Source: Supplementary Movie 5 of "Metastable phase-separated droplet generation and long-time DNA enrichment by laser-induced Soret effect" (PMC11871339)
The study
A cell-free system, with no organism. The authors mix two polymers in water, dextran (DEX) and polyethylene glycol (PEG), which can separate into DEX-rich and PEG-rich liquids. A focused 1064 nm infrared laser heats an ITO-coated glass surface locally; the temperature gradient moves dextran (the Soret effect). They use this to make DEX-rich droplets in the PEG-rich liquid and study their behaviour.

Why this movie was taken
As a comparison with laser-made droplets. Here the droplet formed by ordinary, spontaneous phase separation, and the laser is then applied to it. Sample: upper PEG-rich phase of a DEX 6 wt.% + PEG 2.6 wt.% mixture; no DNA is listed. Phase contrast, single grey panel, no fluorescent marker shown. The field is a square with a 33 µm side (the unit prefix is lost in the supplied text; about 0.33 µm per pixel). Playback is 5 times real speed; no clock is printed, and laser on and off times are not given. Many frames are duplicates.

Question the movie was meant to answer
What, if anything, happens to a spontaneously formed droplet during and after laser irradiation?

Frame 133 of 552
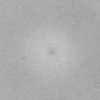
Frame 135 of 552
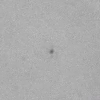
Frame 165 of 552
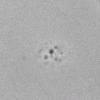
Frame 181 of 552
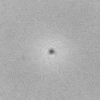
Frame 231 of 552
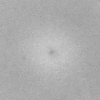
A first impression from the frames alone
Switching the heat off, not on, makes a cluster of new DEX-rich droplets. Seen: the droplet fades to a weak patch while the bright zone is present. After each of four collapses of the zone, many satellites condense around it (142-165, 236-281, 378-435, 519-551), although none existed at frames 1-9. Inference: heating stores extra dextran in a one-phase region held soluble by PEG depletion, warming or both. PEG and cold then return before the dextran disperses, so the liquid is quenched into the two-phase region. The satellites record the dissolved dextran profile left by the heat. This is more than a reversible dissolve-and-return response.

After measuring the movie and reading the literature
Tiny new droplets appear when heating laser stops
After each of four long laser exposures of one droplet, a cloud of tiny droplets (by all signs dextran-rich) grew around it once the laser was off; this is real, but the paper already shows the same cloud around its laser-made droplets.

What cannot be tested comes first: this movie has no dextran, PEG or temperature label, shows one droplet, and prints no laser times. The cause of the satellites is therefore inferred.

The observation is real. No satellite is detected in 9 of 9 frames before the laser or in 294 of 294 frames sampled from the four long exposures. After 4 of 4 long switch-offs small dark droplets appear, averaging 6-9 per frame, mostly 3-4 µm from the centre. A fifth switch-off, at frames 174-180, shows none, but it lasts only about six frames, when the other windows were also nearly blank.

They look newly formed. The bright zone goes in about five frames, while satellites grow over 30-46. Positions are stable within an off-window (0.70-0.86) but unrelated between windows (-0.07 to 0.25). When heating returns they fade or join the centre. One measurement weakens this: satellites pasted into hot frames are mostly lost at 0.3 of their contrast and gone at 0.1. Late in heating the centre itself keeps only about 0.1-0.3. Faint survivors are thus unlikely, not excluded.

The effect recurs in 2 of 3 other movies opened by count: strongly in Movie 1 (0-1 spots to 34-37), faintly in Movie 4. Movie 3 is not informative.

The interpretation is partly supported. In a sister sample, labelled dextran forms a halo wider than the droplet during irradiation, followed by satellites. Warming alone is disfavoured: bulk heating and cooling leave the liquid blank, and a droplet heated and cooled with its whole cell shows no obvious satellites. PEG depletion and a race between PEG and dextran remain untested.

The main discovery is already in the source paper, which says small droplets suddenly appear around the main droplet after the laser stops and then coalesce into it. What is left is the same effect around a spontaneous droplet, over four cycles. A small open point also remains: the droplet called retained came back at -42 instead of -96 after the first exposure, then reached -102, -114 and -132 in later windows, with stepwise gains, at least one a merger. This suggests partial dispersal and rebuilding in one droplet, without a mass measurement. Labelled polymers, matched exposures of both droplet types and a slow ramp-down would decide it.

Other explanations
1. Satellites persist while hot but are too faint to see (about 15%). For: late-hot core contrast is only about 0.1-0.3 of its starting value, and injected satellites are mostly lost at or below 0.3. Against: positions are unrelated between off-windows; satellites fade or join the centre within about 5-8 frames of laser-on; they grow long after contrast is back.
2. Fragments of the old droplet (about 5%). Against: at laser-on they join one central blob; after switch-off they appear 3-4 µm out without visible budding.
3. Temperature alone crossing a phase boundary (about 4%; the reader's 'warming' option). Against: Supp. Figs 8 and 9, phase diagram stated unchanged at 293-363 K.
4. Imaging artefact (about 1%). Against: recurrence in Movie 1 and Fig. 1d.

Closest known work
Nearest: PMC11871339, the source paper (opened). Same liquid, laser and satellites on switch-off; differs only in that the centre was a laser-made droplet after one long exposure. Left as new: the same around a spontaneous droplet, repeated over four cycles.
PMC13261097 (opened by passages): an ionic-liquid droplet keeps a dense domain around it as laser power falls. Same: solute stored around a laser-held droplet; differs: LCST system, cooling dissolves the droplet, no satellites in the passages read.
PMC6152690 (opened by passages): a second quench of separated SF6 gives new droplets inside existing phases; differs: pure fluid, temperature quench.
PMC6152101: abstract opening only.

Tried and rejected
Integrated darkness as a dextran budget: phase-contrast halos make sums swing negative. The 174-180 switch-off as a short-exposure control: too brief. Late-hot texture predicting satellite positions: correlations 0.18-0.43, but late exposure 4 matches the previous off-window (0.43) better than the next (0.33), so non-specific. Movie 3 counts: noisy, start at 42. Dose comparison with Movie 4: frame rates unavailable, though its laser-on frames are fewer (22 of 80). My earlier claim that satellites would be visible while hot was narrowed by the injection test. Searches found no separate DEX/PEG report.

